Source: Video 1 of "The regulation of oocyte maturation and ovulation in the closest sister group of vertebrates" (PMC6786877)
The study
The authors work on the ascidian Ciona intestinalis Type A (Ciona robusta), culturing ovaries and isolated follicles in vitro to study how oocyte maturation and ovulation are regulated. A Ciona follicle contains an oocyte, test cells and follicular cells, and is enclosed by an outer follicular cell layer.

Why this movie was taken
It is part of setting up the in vitro culture, before any drug or peptide tests. An ovary from an adult animal was cut in half and kept in artificial seawater for 16 h at 20°C, with nothing added. It was filmed with a stereomicroscope, one image every 5 min; no fluorescent marker or stain is described, so colours do not report a molecule. The file first shows the whole half ovary on a black background, with a printed title, and also includes a higher-magnification view of a boxed area at the ovary's edge. No scale is stated for the movie, and no clock is visible in the two frames checked.

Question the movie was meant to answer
What, if anything, happens to the follicles of an isolated ovary during hours in plain seawater, and what does it look like close up?

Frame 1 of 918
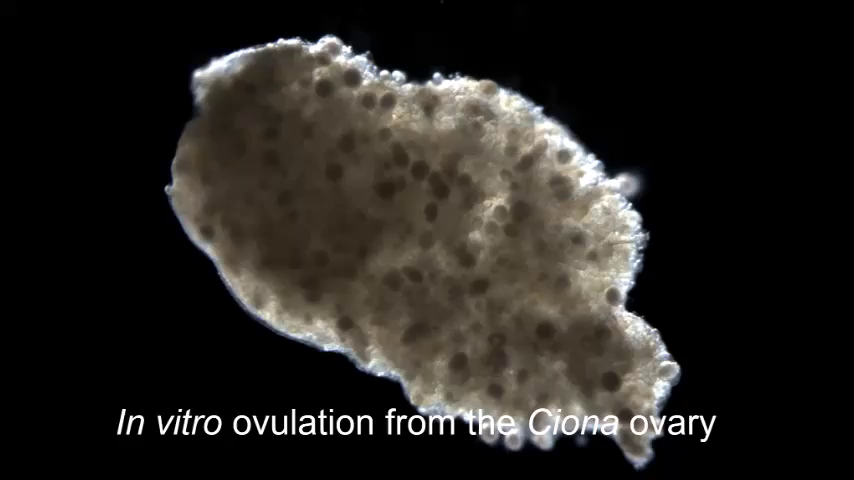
The half ovary holds oocytes at mixed stages of growth, so only some are likely to be ready to leave. In *Ciona*, each oocyte grows with test cells and inner follicular cells around it, all wrapped in an outer follicular layer that keeps it in the ovary. As it fills with yolk it becomes large and opaque. The dense round bodies scattered through the tissue are therefore probably yolk-laden follicles, while paler tissue between and around them would include younger follicles and stroma.

Other work shows that a fully grown oocyte resumes meiosis by breaking down its germinal vesicle, driven by maturation-promoting factor (PMC8936170). A metalloproteinase then helps open the outer layer, probably by digesting its collagen (PMC8149874), and the oocyte escapes with its test and inner follicular cells. In the animal, it would pass to the oviduct. Here the ovary is cut off from the body in plain seawater, so any ovulation must run on signals already within the tissue.

At the start, the dark follicles lie embedded, and the surrounding water holds no obvious crowd of released eggs. A few pale, rounded bodies bulge from or cling to the margin; whether these are follicles, empty envelopes or cut tissue is unclear. A few smaller follicles show a pale centre that might be a germinal vesicle, but the large dark ones are too opaque to show one, so the meiotic state of those likely to ovulate remains unknown.

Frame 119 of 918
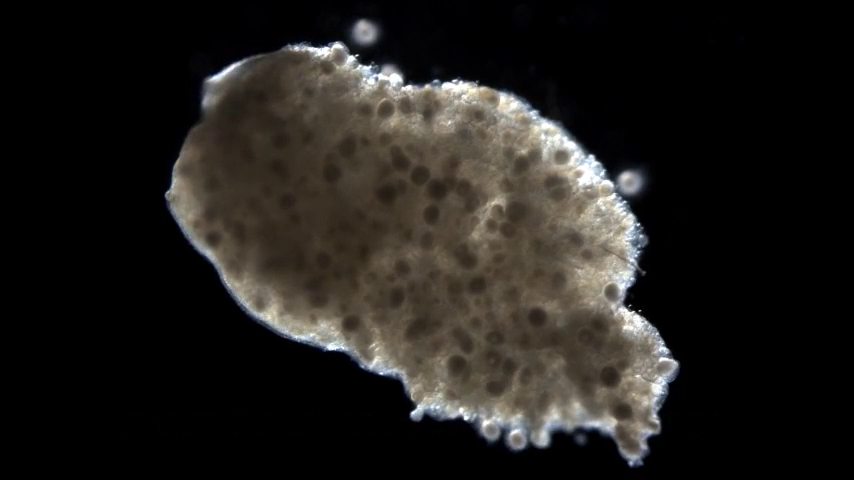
The ovary has begun to release eggs without any added hormone, which suggests that the excised tissue can drive ovulation itself. Two dark follicles just inside the upper margin at the start are gone, and two pale round bodies lie in the water beside that spot, one well clear and one still close to the edge. They are probably the same eggs: a yolky oocyte looks dark against bright tissue and pale against empty water. Their escape itself is not shown, because the opening still fades into the running sequence and both eggs are already out in its earliest images, probably within about 15 min of its start.

This makes the pale bodies clinging to the margin more likely to be emerging or released eggs. The one on the opposite flank now shows a dense core in a paler halo, consistent with an egg carrying its test and follicular cells. At the narrow end, the bulging follicle stays attached but its rounded outer face has become pointed by the end of the interval, about 1.6 h in, so its oocyte may be starting to push out.

A small nub also forms along the lower margin, much smaller than an egg and probably tissue, and several deeper follicles have shifted, probably as the tissue contracts or relaxes around them. Most follicles stay embedded, so release is follicle by follicle. Rupture of the outer layer is not resolved, and passive loosening at cut edges remains possible.

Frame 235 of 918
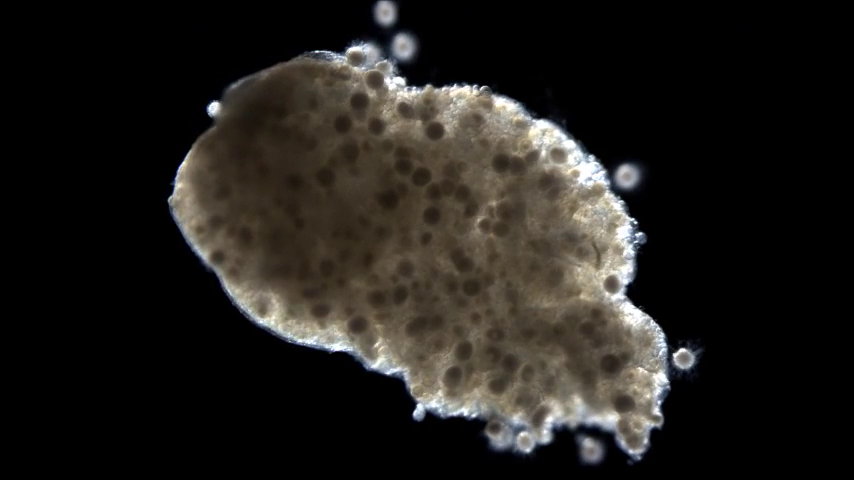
The ovary keeps ovulating, and one egg now shows that it has left as a proper ovulated egg. The body bulging from the narrow end detaches early in the interval, stays beside the margin, and then shows a halo of fine radiating spikes. In *Ciona*, these are the inner follicular cells, which stay on the egg's coat and project outward once the outer follicular layer no longer encloses them. This favours true ovulation over intact follicles simply falling from cut edges, though rupture itself is unseen.

Release is uneven. The upper shoulder changes little at first, then quickly gains several pale bodies in the water and large, sharply outlined dark ones over the nearby tissue, with more added later. Those dark bodies are probably eggs emerging or already freed and lying against the ovary, though follicles shifting into focus is possible. Another egg appears free below the narrow end. The nearby blunt end also draws inward, perhaps by contraction or through lost volume. Most deeper follicles stay put, probably because they are not yet competent.

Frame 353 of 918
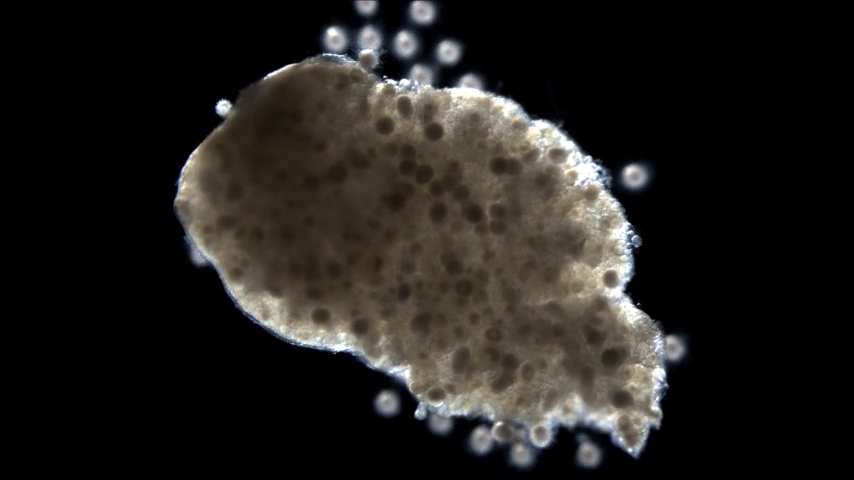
The ovary ovulates in local bursts, and the upper shoulder is now giving up its ripe eggs one after another. Dark bodies over the tissue there move toward the margin and vanish in turn, while the free eggs beyond it rise from about three to eight. This supports the earlier guess that some of them were emerging eggs rather than follicles coming into focus. Two large neighbours hardly move, so release depends on each follicle's own state, perhaps its maturation or how far its outer layer has weakened.

Most of the shoulder's gain comes early, from about three to seven eggs within roughly 50 min, followed by a lull and another departure near the end. The lower margin stays quiet until late, then gains several free eggs, so nothing suggests one ovary-wide trigger. At the edge of the blunt end, a small bright body stands out more clearly from the tissue with a bristly rim, probably an egg fringed with follicular cells. Freed eggs sit apart with near-touching halos, perhaps because these cells act as spacers. Their darker centres, out of focus, cannot be read as germinal vesicles.

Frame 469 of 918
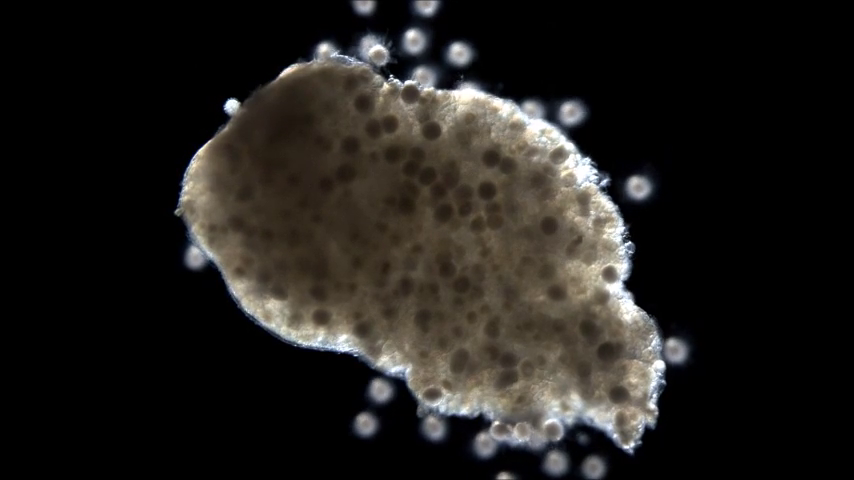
The ovary keeps releasing eggs, and the site of activity has spread along the upper margin. The previously quiet stretch between the shoulder and the outer flank frees two eggs about 40 min apart, late in the interval. No obvious dark follicle is lost beside them, so they probably came from deeper tissue or the hidden face.

One shoulder follicle stays elongated for most of the interval, then rounds up and shifts to the margin. An egg probably deforms while its outer follicular layer or neighbouring tissue confines it, then rounds as that hold gives way. The rupture itself is unseen, and rotation could also change its outline. Elsewhere, a large, sharply outlined body appears abruptly over the outer flank and then barely moves, and several more appear near the shoulder. They may be eggs that have emerged but still rest on the ovary.

At the shoulder's edge, one body now bears clear radiating spikes, probably exposed follicular cells. The lower margin adds at least two more free eggs: one appears beside its outer stretch, and another slips from the attached cluster early, lingers beneath it, then drifts clear. Its place in the cluster is taken by other follicles or eggs, so the margin seems to be resupplied from within. Many follicles remain inside.

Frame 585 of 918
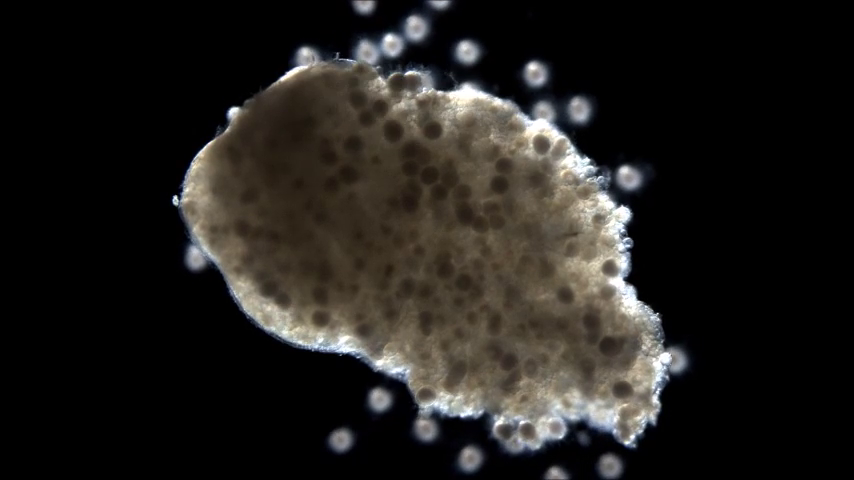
The ovary is still ovulating in local steps, now mainly along the upper margin and outer flank. The spiky body at the shoulder's edge leaves midway and joins the loose eggs beyond it, so an egg can probably shed its outer follicular layer yet stay attached for a while before it floats free.

The dark body that seemed parked over the outer flank creeps toward the upper margin, stalls, then vanishes late, just as a free egg appears beyond that edge and a pale oval body briefly shows at the flank margin. It has probably left as one of these, though which is uncertain. A neighbouring follicle then becomes larger and sharper, as if rising to the surface, and at the shoulder a second dark egg joins one already at the rim.

The lower margin mostly holds its attached cluster while its free eggs drift outward, so their spread is not new release. Many follicles remain inside.

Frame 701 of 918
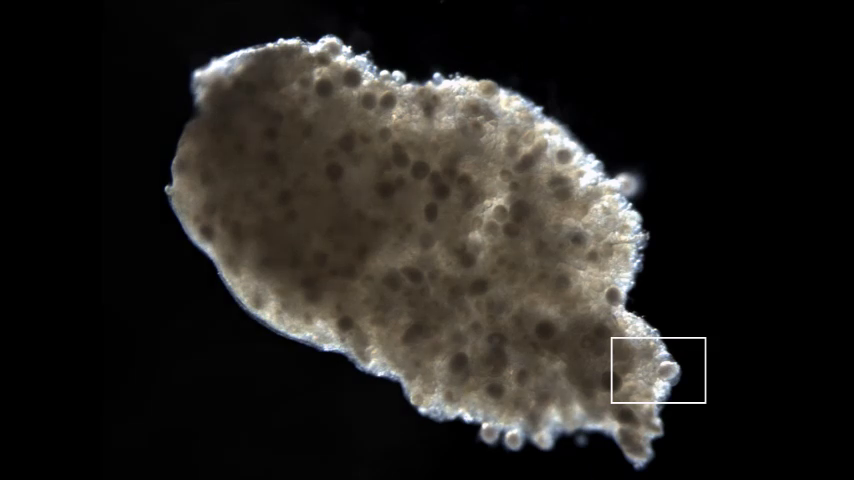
The ovary is still ovulating when the whole-ovary sequence ends, after about 16 h. The follicle that seemed to rise to the surface of the outer flank vanishes within one 5 min step, and a pale body appears just beyond it. The follicle beside it then rounds up, moves out to the margin and becomes an egg with short radiating spikes, probably inner follicular cells exposed once the outer layer is shed. This supports the view that a follicle comes to the surface before its egg escapes, though rupture is still unresolved.

At the shoulder rim, one of the pair apparently departs midway, as a free egg is added beyond it, and a dark follicle from the tissue behind takes its place within one step, so the rim still holds two bodies. The narrow end frees two more eggs near the end. The second passes from dark over the tissue to pale in open water within about 10 min, which confirms that the dark and pale bodies can be the same egg. Many follicles remain embedded, so the ripe pool may not be spent, or those left may not be competent.

The empty water that follows is not egg loss: the movie returns to what looks like the early ovary, held as an unchanging still. Its box marks the narrow end, around the bulging body that later detached, so the close-up should show that release.

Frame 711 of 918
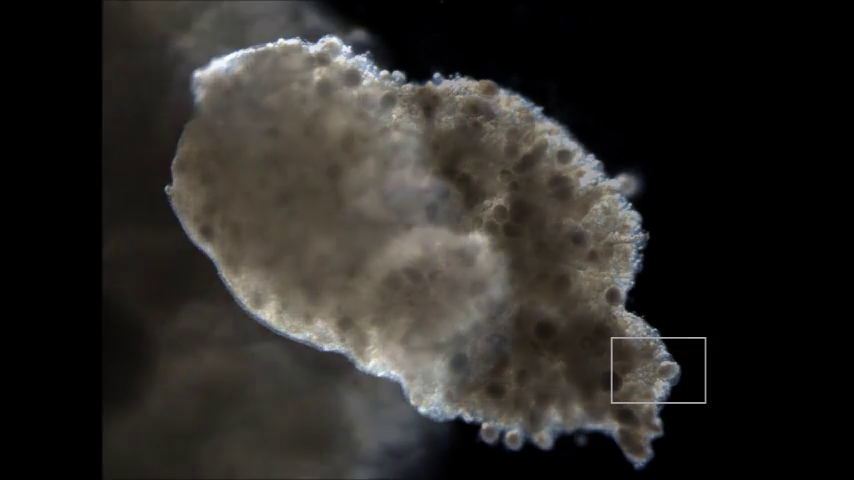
The ovary itself does nothing new here: every follicle in the still keeps its place while a magnified view of the margin fades in over it, so the large pale masses spreading across the tissue are not swelling, fusion or new growth.

In the emerging view, one large rounded body protrudes from the tissue toward open water, with a smaller bulge beside it. The large one is probably the follicle or egg bulging from the boxed narrow end, still attached at this point, although the overlap makes the match provisional. Its smooth outline and pale rim would fit an oocyte still inside its cellular coats, and no radiating spikes are visible, so its inner follicular cells may not yet be exposed. The dark spots within it coincide with follicles in the fading image, so they cannot be read as test cells or a germinal vesicle. Whether its outer follicular layer is intact cannot yet be judged.

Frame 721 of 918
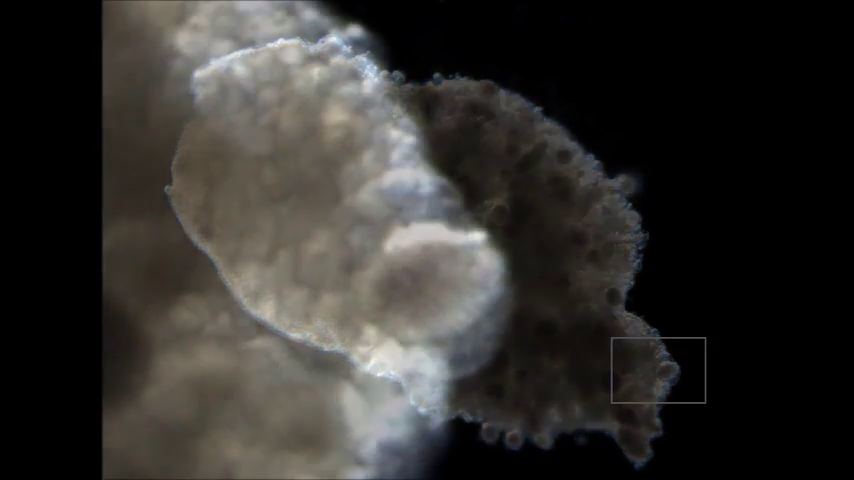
The follicle at the narrow end is still held in the ovary. As the magnified view strengthens over the fading still, its outline keeps its place, with no release, swelling or shape change. The brightening comes from the dissolve, not from the tissue.

What becomes clearer is its organisation: a dense, darker interior, probably yolky ooplasm, sits inside a paler rim that is brightest and thickest on one side. That rim may be the coat of follicular cells, though side lighting could exaggerate the asymmetry. The dark spots over it fade along with the ovary image, supporting the view that they did not belong to this follicle. A dimmer, smooth bulge hugs its lower side and could be a neighbouring follicle or slack outer envelope.

Pale, rounded bumps cover the adjoining tissue, probably smaller follicles or groups of stromal cells. No spikes project from the large body, fitting a follicle that has not yet shed its outer layer, but soft focus could hide them.

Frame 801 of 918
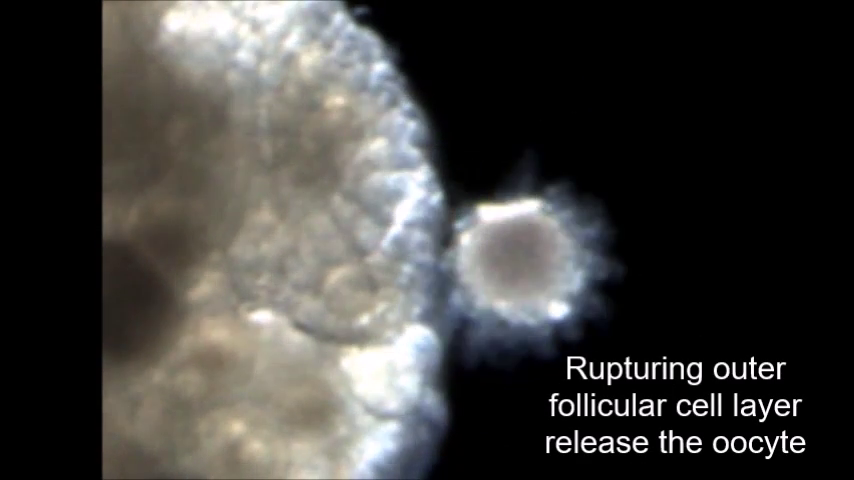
The follicle ovulates: its oocyte escapes, probably through a local opening in the outer follicular layer, and carries its inner follicular cells with it. It first holds its bulging shape, then over about 10 to 15 min its outer face is drawn into a blunt point and the whole oocyte stretches outward. In the next image a broad neck still joins the bulging egg to the ovary, and 5 min later the egg sits outside, round again. That sequence fits the outer follicular layer, named by the caption as rupturing, giving way at one weak spot while still squeezing the egg. An isolated follicle in another movie of this study shows the same squeeze more clearly: its oocyte is pinched into an hourglass as it slips out. Stored tension or contraction in the layer could provide the push, and proteolysis the weakening, but neither is visible here.

This is the narrow-end release already seen in the whole ovary, about 2 h into filming, replayed at higher magnification. The follicular cells are at first a compact, fuzzy coat, then spread into radiating spikes, so they probably unfold once confinement ends. The dim bulge disappears as the egg leaves, so it was probably part of this follicle's coat rather than a neighbouring follicle. The ovary margin flattens behind the egg, and the spent outer layer presumably stays there, though no empty envelope can be distinguished.

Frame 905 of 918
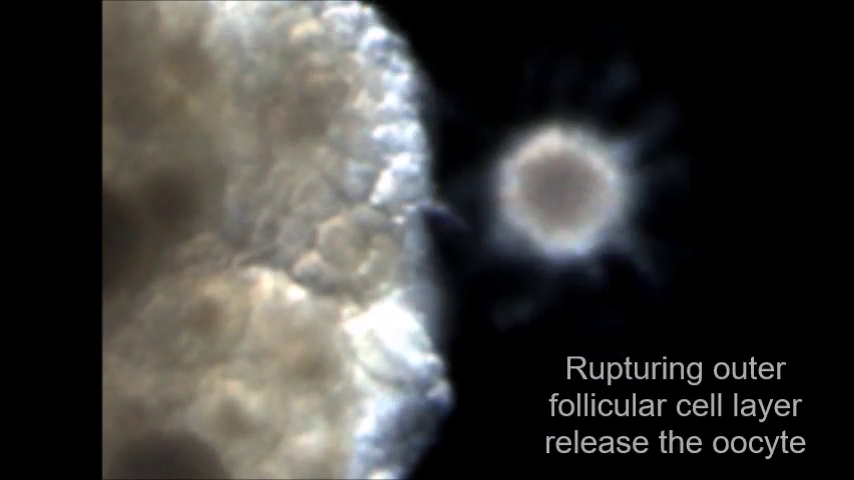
The ovulated egg finishes opening its follicular coat and then comes away from the margin. Over about 2.7 h its inner follicular cells lengthen from spikes roughly half an egg radius long to the longest slightly exceeding one radius, while the egg shifts only a little beside the ovary. The coat therefore keeps unfolding after escape, probably as cells once pressed flat by the outer layer extend. In ascidians, these cells are thought to help eggs float and to take part in fertilisation. The egg itself stays round and about the same size, so the shape change during escape left no lasting deformation.

The final separation is abrupt, within one 5 min step. A faint strand seems to bridge egg and margin beforehand; after the egg moves away, a thin flap projects from the margin near the release site. This may be torn outer follicular layer that had tethered the egg, a possible remnant I could not distinguish earlier, though mucus or loose tissue would look similar. In another movie of this study, an isolated follicle's shed coat collapses into a small knot that stays joined to the egg for a while, so such a tether is plausible. The egg is now out of focus, so its smoother halo does not mean the spikes retracted.

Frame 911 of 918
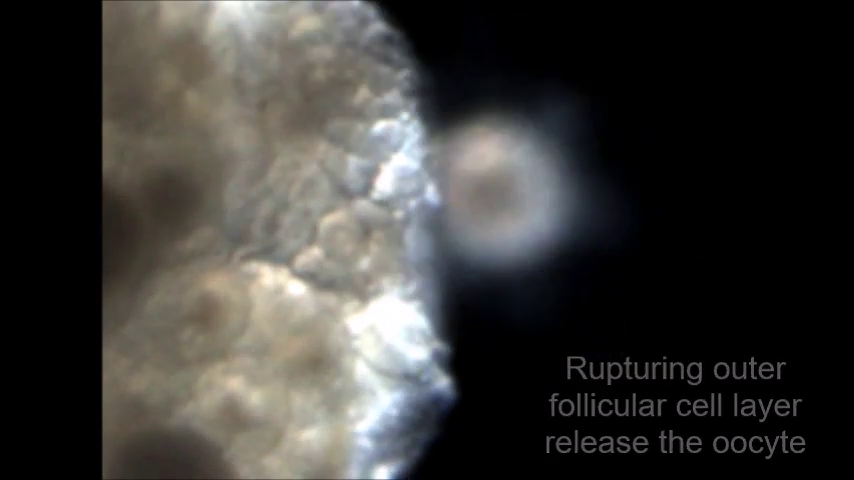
The egg is now outside the ovary but drifts back toward it, so separation has not carried it far. Over about 10 min, it first shifts sideways along the ovary and nearer to the margin, then comes almost against the tissue. A freed egg has no means of swimming, so weak water currents probably carry it, although a fine tether too thin to see could also limit its range.

The flap at the release site shortens from a pointed strip to a stub and then a small nub. This would fit torn outer follicular layer recoiling or contracting once it no longer holds an egg, but folding or turning out of view would look similar. Nearby, the upper margin dims and changes outline, perhaps as the tissue contracts or shifts.

The egg remains round. Its apparent enlargement and fading spikes come from worsening focus, so they do not show swelling or loss of follicular cells.

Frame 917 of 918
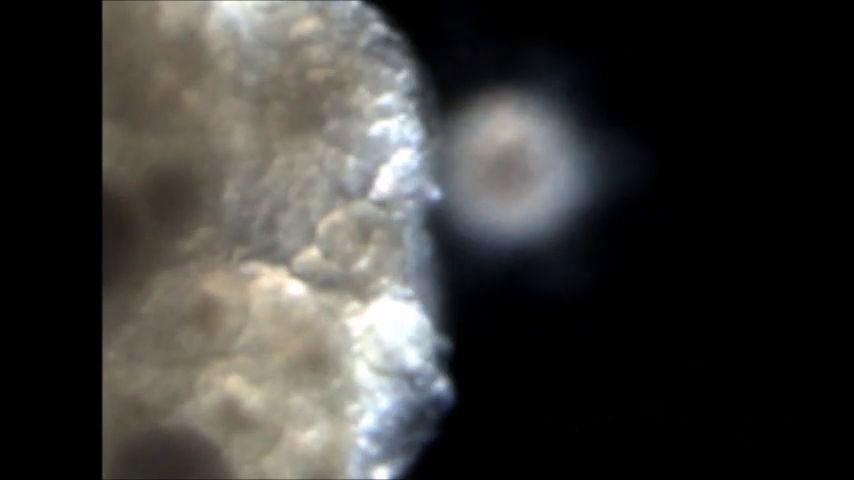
The ovulated egg stays free but close to the ovary, and no second follicle opens in this view before the movie ends. It moves off the margin in one 5 min step, then hardly shifts in the next, without settling on the tissue. Having come almost against the ovary, it did not stick, which fits passive drifting. The whole-ovary sequence adds a caution: after this moment an egg stayed beside the narrow end, within about one egg diameter, for the remaining 10 h. It is almost certainly this one, so a fine tether, tangled follicular cells or still water probably held it there.

The nub at the release site does not keep shrinking and looks slightly more pointed at the end. This makes folding or turning of the flap a better explanation than steady recoil for much of its earlier shortening. The rounded follicles nearby keep their shape, and none bulges outward.

Overall, the isolated ovary ovulates in plain seawater, so at least its ripest follicles need no added hormone. Whether signals arose during culture or before dissection cannot be told, and the egg's meiotic stage remains unseen.

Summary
A *Ciona* follicle holds its yolky oocyte, with test and inner follicular cells, inside an outer follicular layer; ovulation requires that layer to open. Each 5 min image is held for three file frames, so the whole-ovary sequence (frames 61 to 637) spans the stated 16 h. At frame 1 most follicles lay embedded, with a few pale bodies already at the margin. By frame 119 (about 1.6 h) the half ovary had released eggs, and by 353 (about 8 h) many floated beyond the upper shoulder and lower margin. Release continued in local steps to frame 637, with many follicles still inside. Frame 701 is a returned early still.

The close-up then replayed one release already seen at the narrow end, about 2 h into filming. Between frames 721 and 801 the follicle's outer face was drawn into a blunt point over 10 to 15 min, and within a further 10 min a round egg was out, still wearing its follicular cells. By 905 these had spread into long spikes and the egg had separated. It stayed nearby to frame 917, and the whole-ovary view shows an egg, almost certainly this one, beside the narrow end for the remaining 10 h.

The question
Follicles ovulate, one by one and unevenly, in plain seawater. Frames 1, 119, 235 and 353 show this across the ovary; 721, 801 and 905 show one release close up. The movie answers clearly that eggs leave and how they look: a protruding follicle yields a round egg fringed with follicular cells. It answers only partly how the follicle opens. The caption names outer-layer rupture, and the pointed deformation, brief neck and later flap fit it, but the tear itself is not resolved. Maturation is not answered, because the large, opaque follicles show no germinal vesicle. Nor does the movie tell whether signals began before dissection or whether cutting contributed. Some spontaneous release is expected: in other work, about 9% of isolated pre-ovulatory follicles ovulated within 24 h in seawater alone (PMC8149874).

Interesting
1. Neighbouring follicles released in bursts, especially at the shoulder by frame 353, where free eggs rose from about three to seven within 50 min. They may share a local signal, similar maturity or weakened tissue. Clustering is fairly clear; its cause is not. Track every follicle in several ovaries, test clustering statistically, and compare isolated follicles.

2. Inner follicular cells kept extending after escape (801 to 905), the longest growing from about half an egg radius to slightly over one in 2.7 h. Release from compression may let them spring out, or they may actively elongate; hours of growth favour something slower than simple springing. I am confident of the extension, not its mechanism. Remove the outer layer by hand, with and without cytoskeletal inhibitors, and measure spike length.

3. The follicle became pointed before release, and a faint strand and flap appeared around separation. One weak spot may open under tension, leaving torn layer as a brief tether. An isolated follicle in another movie of this study supports this: its oocyte is pinched as it exits, and the collapsed coat stays joined to the egg for a while. The deformation is clear, the tether here only possible; mucus could look alike. Label outer-layer membranes and actin, film faster, and cut the layer by laser to measure recoil.

